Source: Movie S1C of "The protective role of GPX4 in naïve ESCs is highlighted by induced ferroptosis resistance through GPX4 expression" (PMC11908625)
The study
The authors compare mouse embryonic stem cells (ESCs) kept in two pluripotent states, naïve and primed, and test how each responds when the antioxidant β-mercaptoethanol (bME) is removed from the culture medium.

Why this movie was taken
It is one of four time-lapses, naïve ESCs with (A) or without (B) bME and primed ESCs with (C) or without (D) bME. By file order this should be C, primed ESCs with bME, the control; no label in the frames confirms it, so the bME condition is not certain. Primed ESCs are grown on Matrigel with bFGF and activin A. The exact cell line (PJ1 or POG2) is not stated for the movie. It is a single field of live cells imaged by transmitted light on a JuLI Stage automated imager; there is no fluorescent marker. Frame interval, total duration and scale are not given, and no clock or scale bar is visible.

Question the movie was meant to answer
How do the cells and colonies in this culture condition look and change over time?

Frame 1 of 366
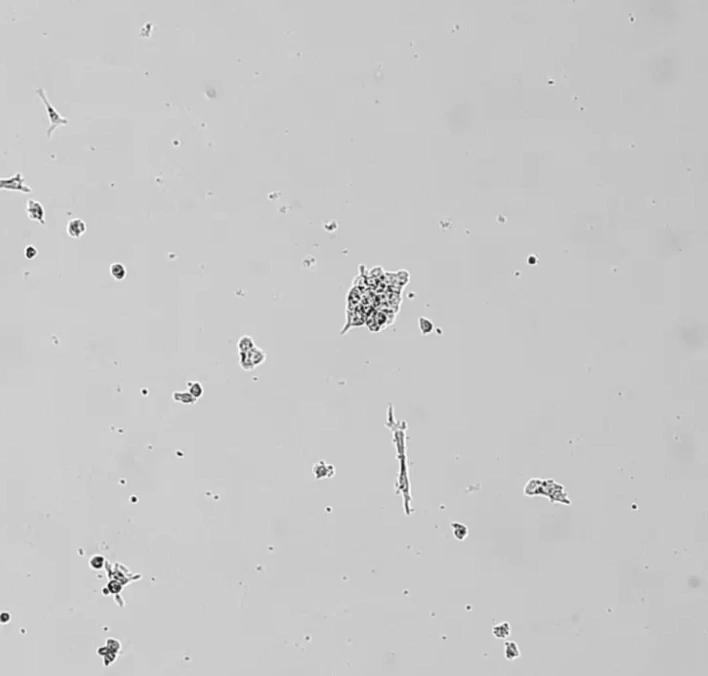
These are probably primed mouse ESCs, which resemble the post-implantation epiblast. From other work, activin A (through SMAD2/3) and bFGF (through ERK) keep such cells pluripotent, integrins anchor them to Matrigel's laminin, and cadherins join them into flat epithelial colonies; in mouse epiblast stem cells N-cadherin protein was abundant and E-cadherin scarce, the reverse of naïve cells [PMC4588589]. Primed cells have a low threshold for apoptosis [PMC4197944], and in human primed cells losing neighbours adds actomyosin hypercontraction and death. bME helps cultured cells obtain cysteine, largely by reducing cystine in the medium, and so supports glutathione synthesis and defence against peroxides. The experiment asks how far each pluripotent state depends on that support; this movie may be the primed control with bME, but nothing in the frame confirms it.

The culture is sparse and appears recently plated. One compact cluster, perhaps a couple of dozen cells, already adheres to the matrix: its cells are packed tightly together, and a few at the edge extend pointed protrusions. Elsewhere, small groups of a few cells could found further colonies. Isolated cells range from spread, spindle or branched forms, which have clearly attached, to compact round ones that may be unattached, dividing or dying. The long, thin cells could be primed cells without neighbours or differentiating cells; shape alone cannot decide. Small dense particles are probably debris from cells that died during passaging.

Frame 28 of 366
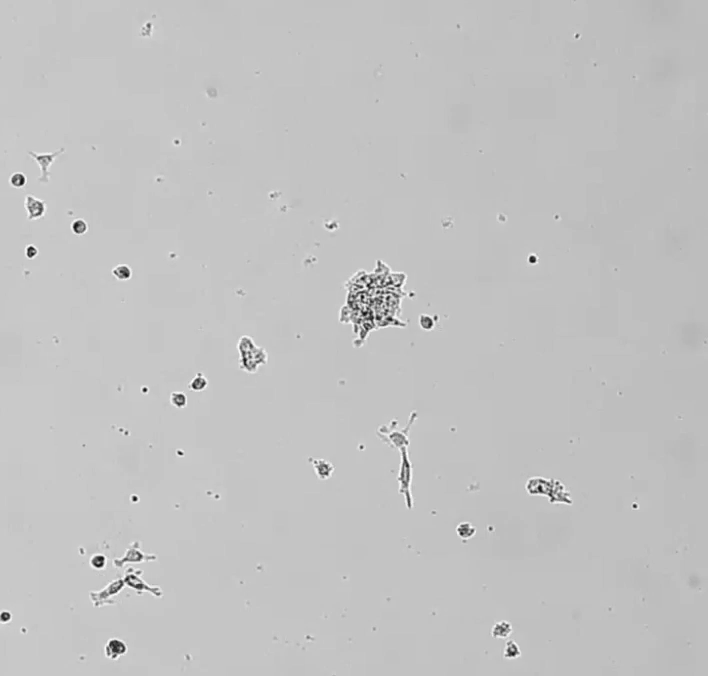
The attached cells are remodelling their grip on the matrix more than they are visibly multiplying. Cells at the colony's rim now extend several pointed and lobed protrusions, widening its footprint, while the interior stays tightly packed; Rac-driven actin assembly and new integrin adhesions probably push the rim outward as cadherin junctions hold it together. A gain in cell number is possible but cannot be counted here.

The tangled group near the culture's lower-left edge has opened into three spread cells, and in the spindle-shaped pair one partner has flattened and branched while still touching the other. Other cells contract: a spindle cell at the left margin appears to have rounded up, and a two-cell group has separated into two compact cells. Rounding could mean mitosis, lost adhesion or early death; no division is visible. Many isolated round cells have barely moved or spread, so attachment and survival probably vary widely between cells.

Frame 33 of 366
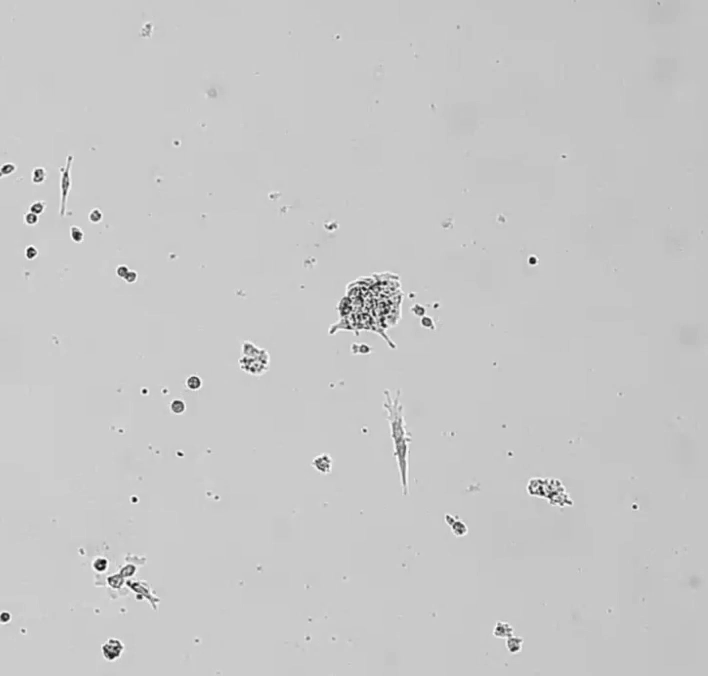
The colony now reels in much of its spread rim. Most of the short lobes are gone and its outline is smoother, while two longer protrusions grip the matrix along its lower side. Cortical actomyosin, transmitted through cadherin junctions, probably pulls the rim inward where integrin adhesions let go, so the widening noted earlier was partly a reversible probing phase rather than steady growth. A small cell or fragment now lies free just below the colony, perhaps the tip of the former lower protrusion.

Isolated cells also reshape. The spindle-shaped pair has drawn into one narrow bundle, apparently two cells aligned side by side, with fine processes at one end. The lower-left trio has narrowed, and two neighbouring cells have become smooth and round.

Several single cells, including one beside the colony, have been replaced by touching pairs. This suggests division, but the act itself is not seen, and cells meeting, drifting in or fragmenting could look similar.

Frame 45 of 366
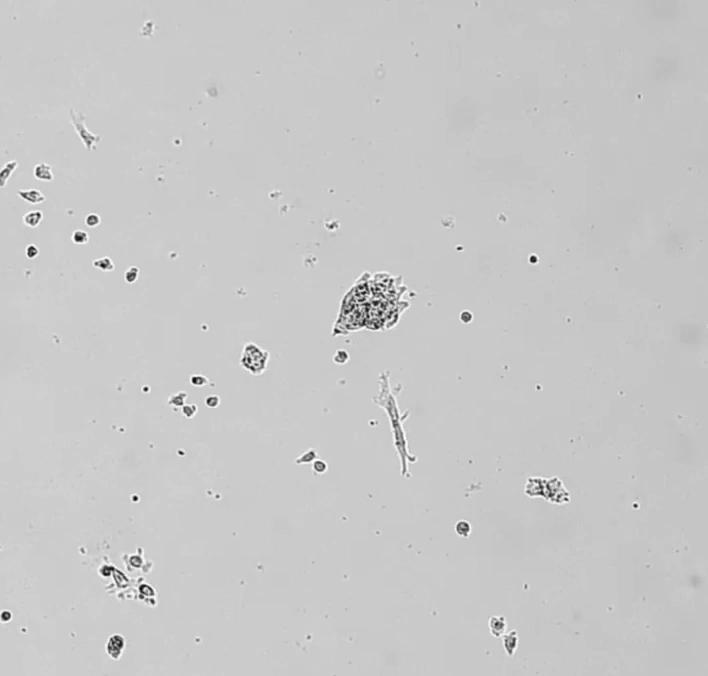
The culture is now probably multiplying. The two neighbouring cells that had become smooth and round by frame 33 are replaced by four smaller cells, two of them already extending small protrusions. This favours mitotic rounding over lost adhesion or early death: cortical tension rounds the cell for division, and the daughters then rebuild integrin adhesions. Cytokinesis itself falls between the frames. A single cell below and left of the colony has likewise become a pair, one partner tapered, the other round.

The earlier touching pairs near the left margin have drawn apart, so new sisters, if that is what they are, do not always stay joined as a founding colony. The upper-left spindle cell has probably crawled upward and broadened.

The colony withdraws its long lower-right protrusion while its right rim pushes out several points, so probing shifts from one side to another. The two small cells beside it are gone; a single round cell now lies farther to the right, so one has probably moved away, while the other may have joined the rim. The aligned bundle shifts toward the colony behind a broadened, fan-like end, while its far end shortens, which suggests directed crawling.

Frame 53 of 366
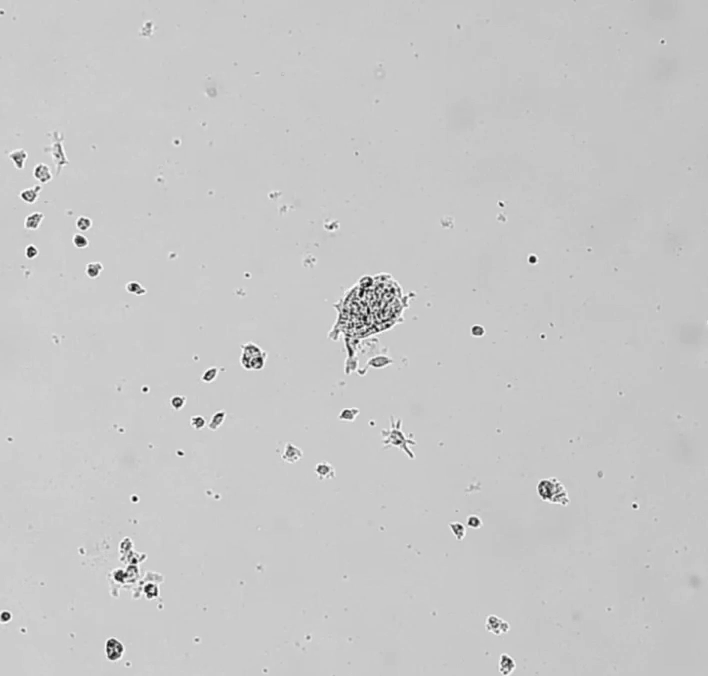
The paired cells are coming apart while the colony becomes rounder and slightly larger. The aligned bundle is gone: a star-shaped cell sits along its former length, and an elongated cell now lies just under the colony, trailing a thin process. Most likely its two cells parted and one crawled toward the colony, which would fit the earlier two-cell reading, though the crossing itself is not seen and this cell could instead have left the colony.

The colony has pulled in its right-hand points, probably as cortical actomyosin tension and cadherin adhesion smooth its outline, while a new stalk reaches down below. Its footprint still grows by perhaps a fifth, so this is rounding rather than shrinkage. A round cell at its upper edge could be in mitosis or being shed.

The pair below and left of the colony has separated, and both cells now bear short protrusions. All four probable daughters persist. Another single round cell, toward the lower right, has become one tapered and one round cell, again suggesting division. The lower-left group looks clumped and fragmented, perhaps dying.

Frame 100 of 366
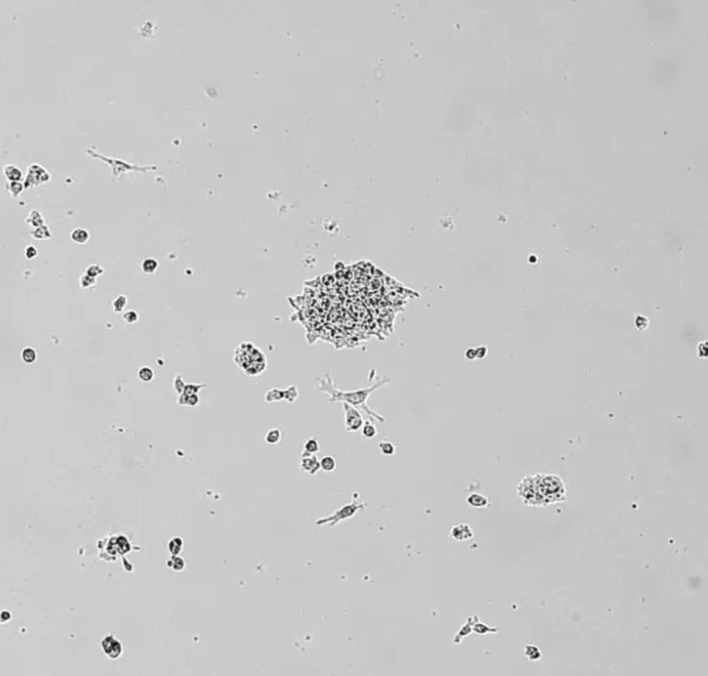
The culture is now expanding through several clusters. The main colony's footprint has grown markedly, roughly doubling by eye. Along the way it loses the lower stalk, then throws out and retracts long protrusions, ending with short points around most of its rim. Division and spreading probably both contribute, as cortical tension and cadherin junctions keep the sheet together. The lower-right cluster contracts first, then spreads into a broad colony, while the compact cluster left of the main colony enlarges more modestly.

Cells also assemble: two of the four probable daughters touch again, compact, and appear as three or four cells, so parted cells can still found a colony, presumably through re-formed cadherin contacts. A long-lived round cell right of the main colony becomes a touching pair late, favouring division.

Some elongated cells stay motile outside colonies. The one under the main colony keeps reshaping without joining it, so clustering is not universal. The lower-left group repeatedly extends processes, so my suggestion that it was dying was too broad.

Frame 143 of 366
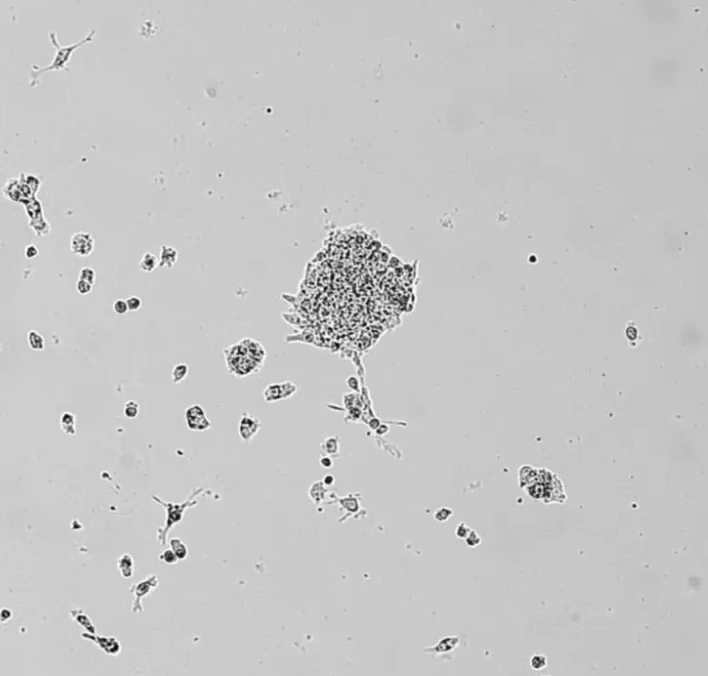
The colony is now growing partly by recruitment. The touching pair to its right moves up to the rim and is no longer separate thereafter, probably incorporated as contacting cells build cadherin junctions. The elongated cell beneath also bridges to the colony, so its earlier independence was temporary; with several smaller cells it forms a strand-tethered outpost, whose bridge may transmit tension.

The colony's footprint enlarges again, mainly upward, as spiky protrusions give way to rounded cells on the right while fingers persist at lower left. Division probably contributes, but individual interior cells cannot be followed.

Other groups compact: the left-margin clusters join into a chain and the dumbbell pair left of the outpost becomes one short body. The lower-right colony contracts and reshapes without clear net growth, so its earlier spread did not mean steady expansion. A long-lived round cell left of the main colony is replaced by two small, spiky cells, favouring division. The upper-left branched cell keeps crawling away, so not every cell seeks neighbours.

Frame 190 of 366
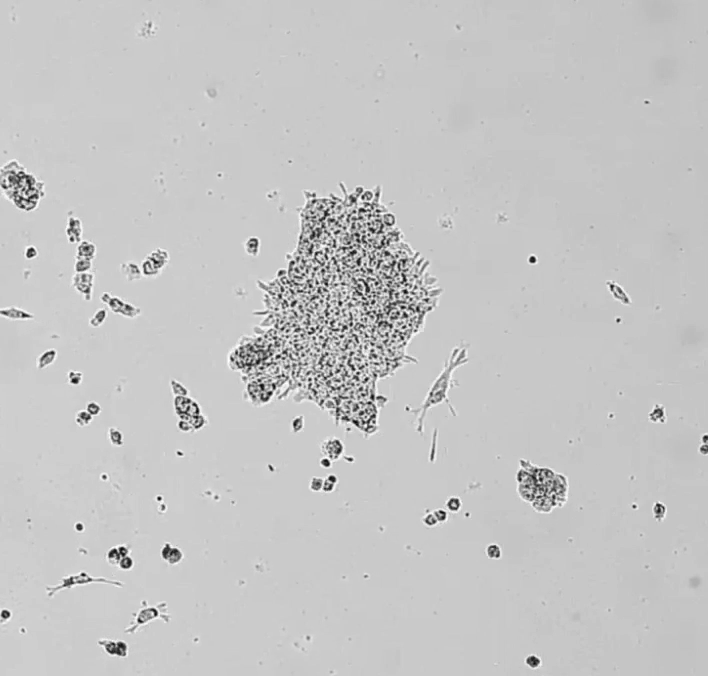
The main colony is now growing by engulfing neighbouring groups as well as enlarging its own sheet; its footprint grows roughly 2.5-fold. Spiky protrusions lead the early expansion. One reaches the compact cluster on the left by frame 160, but the bridge is lost by frame 165, so a first touch does not commit colonies to fuse. The advancing lower margin reaches it again by frame 183, and this cluster and a smaller one beneath it merge by frame 190, still as denser lobes, as if rounded by their own cortical tension. Cadherin contacts probably come first, with flattening to follow. Rounded cells along the upper rim may be in mitosis. The rim also sheds: a cell stretched out from its upper left stands free by frame 183.

The outpost sorts itself: its tether is lost, its compact cells gather and fuse with the colony's lower tip, while elongated, branched cells stay outside and crawl along its right flank. The bridge I read as recruitment was therefore only transient for these cells. They may have weaker cadherin adhesion or be differentiating, but shape cannot tell.

At the left margin the earlier chain draws in by frame 153 to found a dense second colony. Beside it, a spread cell rounds up and is replaced by two, favouring division. The lower-right colony narrows, then rounds up and enlarges by about half. The upper-left branched cell leaves the field.

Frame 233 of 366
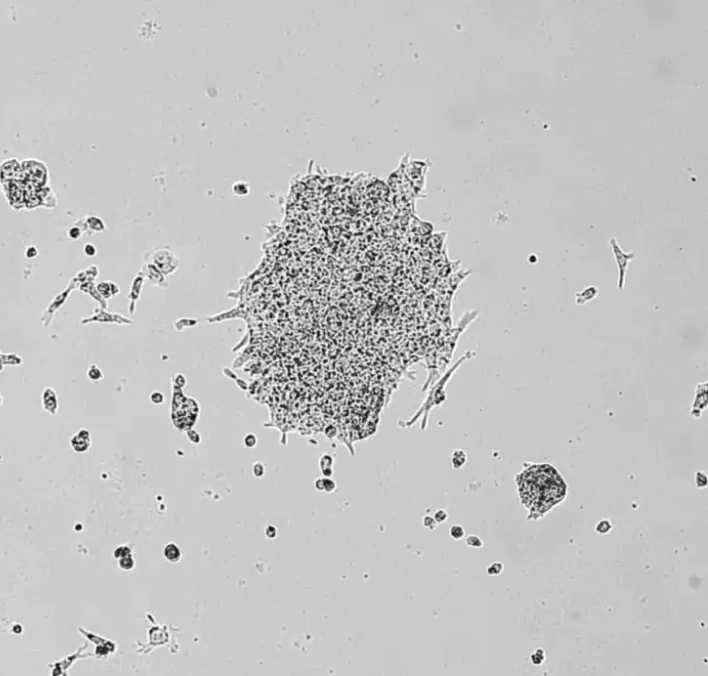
The main colony now assimilates the groups it engulfed and rounds out into one sheet, its footprint growing by about half. The dense left lobes flatten and lose their outlines by about frame 203, which supports contact first and flattening later: as cadherin junctions become continuous, tension at the old boundaries probably relaxes and integrin adhesion spreads the cells. Division probably adds cells too, but remains unresolved inside the sheet.

Growth is still exploratory. The lower tip first stretches down to nearby cells, then broadens back into the sheet. An upper-right strand extends far out with a rounded end before shortening into a lobe. At the left rim a long projection ends as a free elongated cell beside a shorter finger, suggesting escape. The branched cells on the right now nearly touch the advancing rim, yet stay distinct.

The colonies differ in pace. The dense upper-left one also enlarges by about half while staying compact, whereas the lower-right one smooths its edge and gains only about a tenth. Between the upper-left and main colonies, a row of small cell groups loosens into spread, elongated cells, so cohesion among those few cells was temporary.

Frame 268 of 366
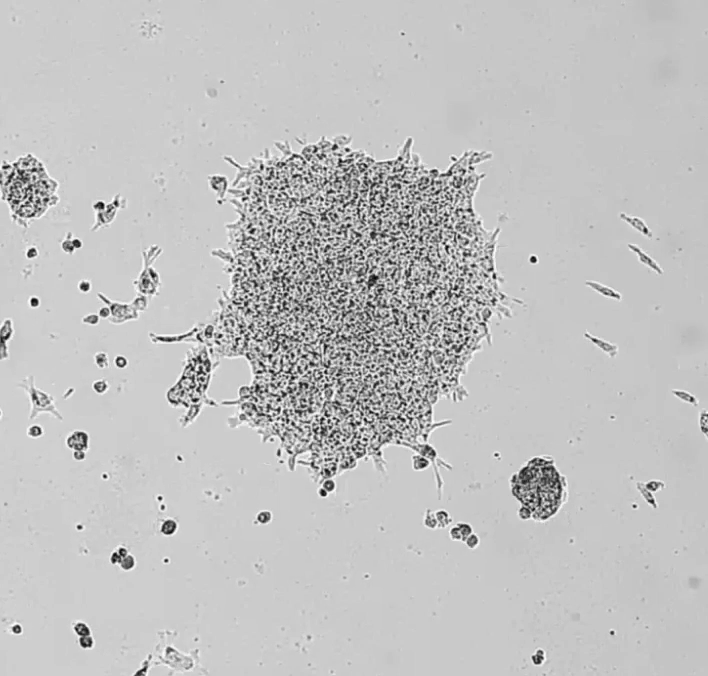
The colony is expanding around most of its perimeter, its footprint growing by nearly 60%. Early on, smooth concave edges span anchored points at the upper left and right, as cortical actomyosin tension would produce; the rim then bristles with spikes and fills outward, probably through Rac-driven protrusion and new integrin adhesions. Division inside remains unresolved.

Contacts lead again: the enlarging left cluster is now joined or nearly joined to the rim by a bulge above and strands below, which partly enclose bare matrix. A single cell near the colony's upper-left rim becomes a touching pair, and a colony finger reaches one partner, perhaps a step toward recruitment. The branched cells on the right largely merge into the rim, so their separateness was temporary.

Two solitary cells far right each round into a pair, and four spindle cells follow. Lone cells therefore probably divide, yet these daughters disperse instead of founding colonies. The lower-right and upper-left colonies stay rounded and each grow by roughly 30%, about half the main colony's gain, so spreading differs between colonies sharing the same medium.

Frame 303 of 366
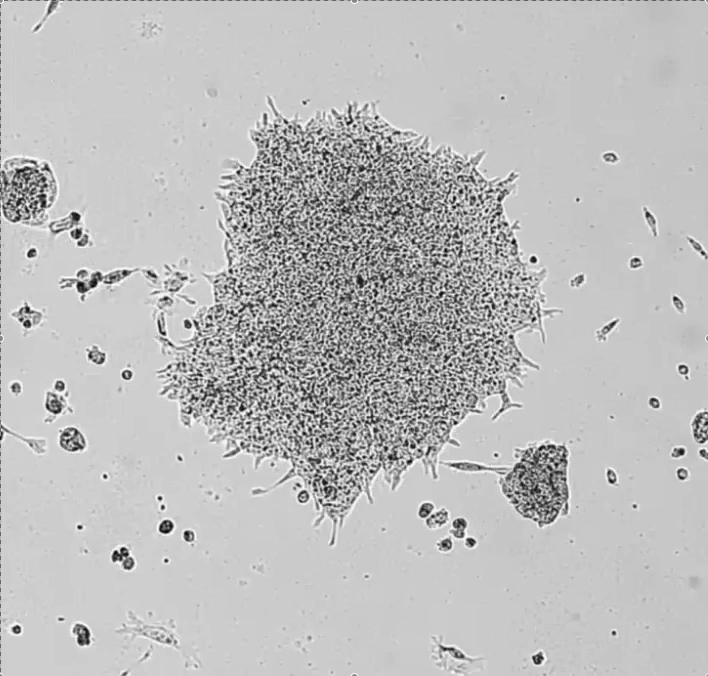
The main colony is taking in another cluster while pushing out its whole rim, and its footprint grows by about 40%. The left cluster first broadens its contact, closing over the bare matrix, then persists as a denser lobe and finally flattens until no boundary remains. This repeats the contact-then-flattening order; continuous cadherin junctions probably relax boundary tension while integrin adhesions spread the cells.

Just above, crawling cells string into a chain that reaches branched cells at the rim, perhaps the next recruits, though they remain distinct. The lower-right colony now grows faster than the main one, by about two-thirds, and becomes angular. Most of this gain comes before a spindle cell beside the main rim elongates to touch it by frame 303, nearly bridging the two, so contact did not start it. Its long compact phase looks reversible, and tension along such a bridge could draw the colonies together.

The upper-left colony smooths and gains a thin rim around its dense core, probably spread lamellae. On the far right, scattered cells become more numerous and many are small and round late on, favouring division, although some may have crawled in; they still do not cluster.

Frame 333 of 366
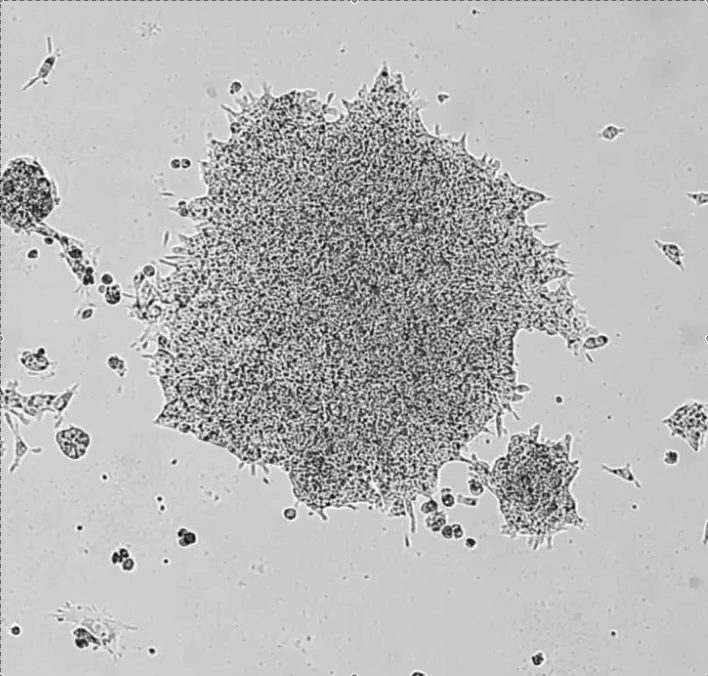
The main colony keeps recruiting neighbours as its sheet spreads, its footprint growing by about a quarter. The bridge to the lower-right colony first fails: its spindle cell contracts against that colony. The small colony nevertheless bristles with protrusions and spreads, growing by more than half, and late on a new strand of cells joins the two, leaving a concave edge over bare matrix. Cadherin contacts probably carry tension across it, but the colonies remain distinct.

The left chain also breaks early. Its branched cells are drawn into the rim, while others regroup into a strand attached to the upper-left colony. That colony loses the thin rim I called lamellae, so any such spreading was reversible.

A right-hand lobe reaches out on its own first: at frame 323 it extends a broad protrusion toward an elongated pair of cells still separated from it, and only at frame 333 does it touch them. Contact therefore did not start this growth, though chance or a diffusible cue could have aimed it. One cell near the upper-left rim becomes a pair, favouring division. Far right, scattered cells become fewer beside a larger, spread cluster; some may have joined it or left the field, weakening my view that they do not cluster.

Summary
Probable primed ESCs build an epithelium by adhesion, division and recruitment. Integrins presumably grip the matrix, actin protrusions advance the rim, and cadherin junctions with cortical tension hold the sheet together; in mouse epiblast stem cells the main cadherin protein is N-cadherin [PMC4588589]. Times are frame numbers. The images change about every six frames, as in two other recordings of this study whose clocks advance one hour per image, so frames 28–333 probably span about 50 hours; the picture is frozen before and after.

At frame 1, one small cluster and scattered cells are attached. Through frame 53, the cluster mostly probes and retracts, while round cells elsewhere are replaced by pairs, which favours division. By frame 100, the main colony has more than doubled in area. By frame 143 it has probably incorporated a neighbouring pair and is tethered to an outpost. A left-margin chain gathers into a dense second colony by frame 153. By frame 190 the main colony joins dense left-hand clusters, which flatten into the sheet by about frame 203. Another cluster follows by frame 303. At frame 333, a strand links the spreading lower-right colony to the main one, whose footprint has grown about 40-fold. Outside it, some cells cluster, while others crawl alone or stay round.

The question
In this culture, cells survive well enough to form a large, cohesive, flat colony with a spiky, exploratory rim. It grows from frame 1 through frames 143, 233 and 333 by spreading, absorbing neighbours and probably dividing; if images are hourly, its area doubles about every nine hours after frame 100, recruitment included. Behaviour is uneven: the upper-left colony grows but stays compact, and many single cells never join one.

The movie answers the descriptive question clearly for this one field, but only partly for cell number and survival, since division inside the sheet and death are unresolved. It cannot show what bME does. The condition is unlabelled and pluripotency is unmarked. Two other recordings, labelled J1 control and J1 bME-depleted and probably naïve, show colonies growing in the first and cells fragmenting by about 33 hours in the second; nothing like that collapse occurs here. Robust growth fits the presumed bME control, but primed cells that tolerate bME loss might look the same, so the matched primed movie is needed.

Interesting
1. Absorbed clusters touch first and flatten later (frames 183–203 and 268–303), yet an early bridge at frame 160 broke before the lasting one formed. Durable contact may lower boundary tension and let cells spread. I am fairly confident of the sequence, less of the mechanism. Image labelled N- and E-cadherin and myosin during fusion, cut boundaries by laser, and inhibit ROCK at low dose.

2. Colonies sharing one medium differ: at frame 333, the upper-left one is compact and the main one flat, while branched cells remain apart. This could reflect different pluripotent states, early differentiation or local adhesion. The difference is clear; its cause is a guess. Stain this field afterwards for OCT4, KLF4, OTX2 and lineage markers, and image glutathione redox state with a Grx1-roGFP2 sensor.

3. The lower-right colony switches pace: its area grows about 1.5-fold over frames 190–268, then about 2.7-fold over frames 268–333, while the main colony slows. The change starts while several cell widths still separate the two rims and before any bridge touches it, so pulling through a bridge is unlikely to be the trigger. Secreted signals, its own size or a change in adhesion remain possible; one case gives low confidence. Vary colony spacing, exchange or flow the medium, and follow ERK and SMAD2/3 reporters.

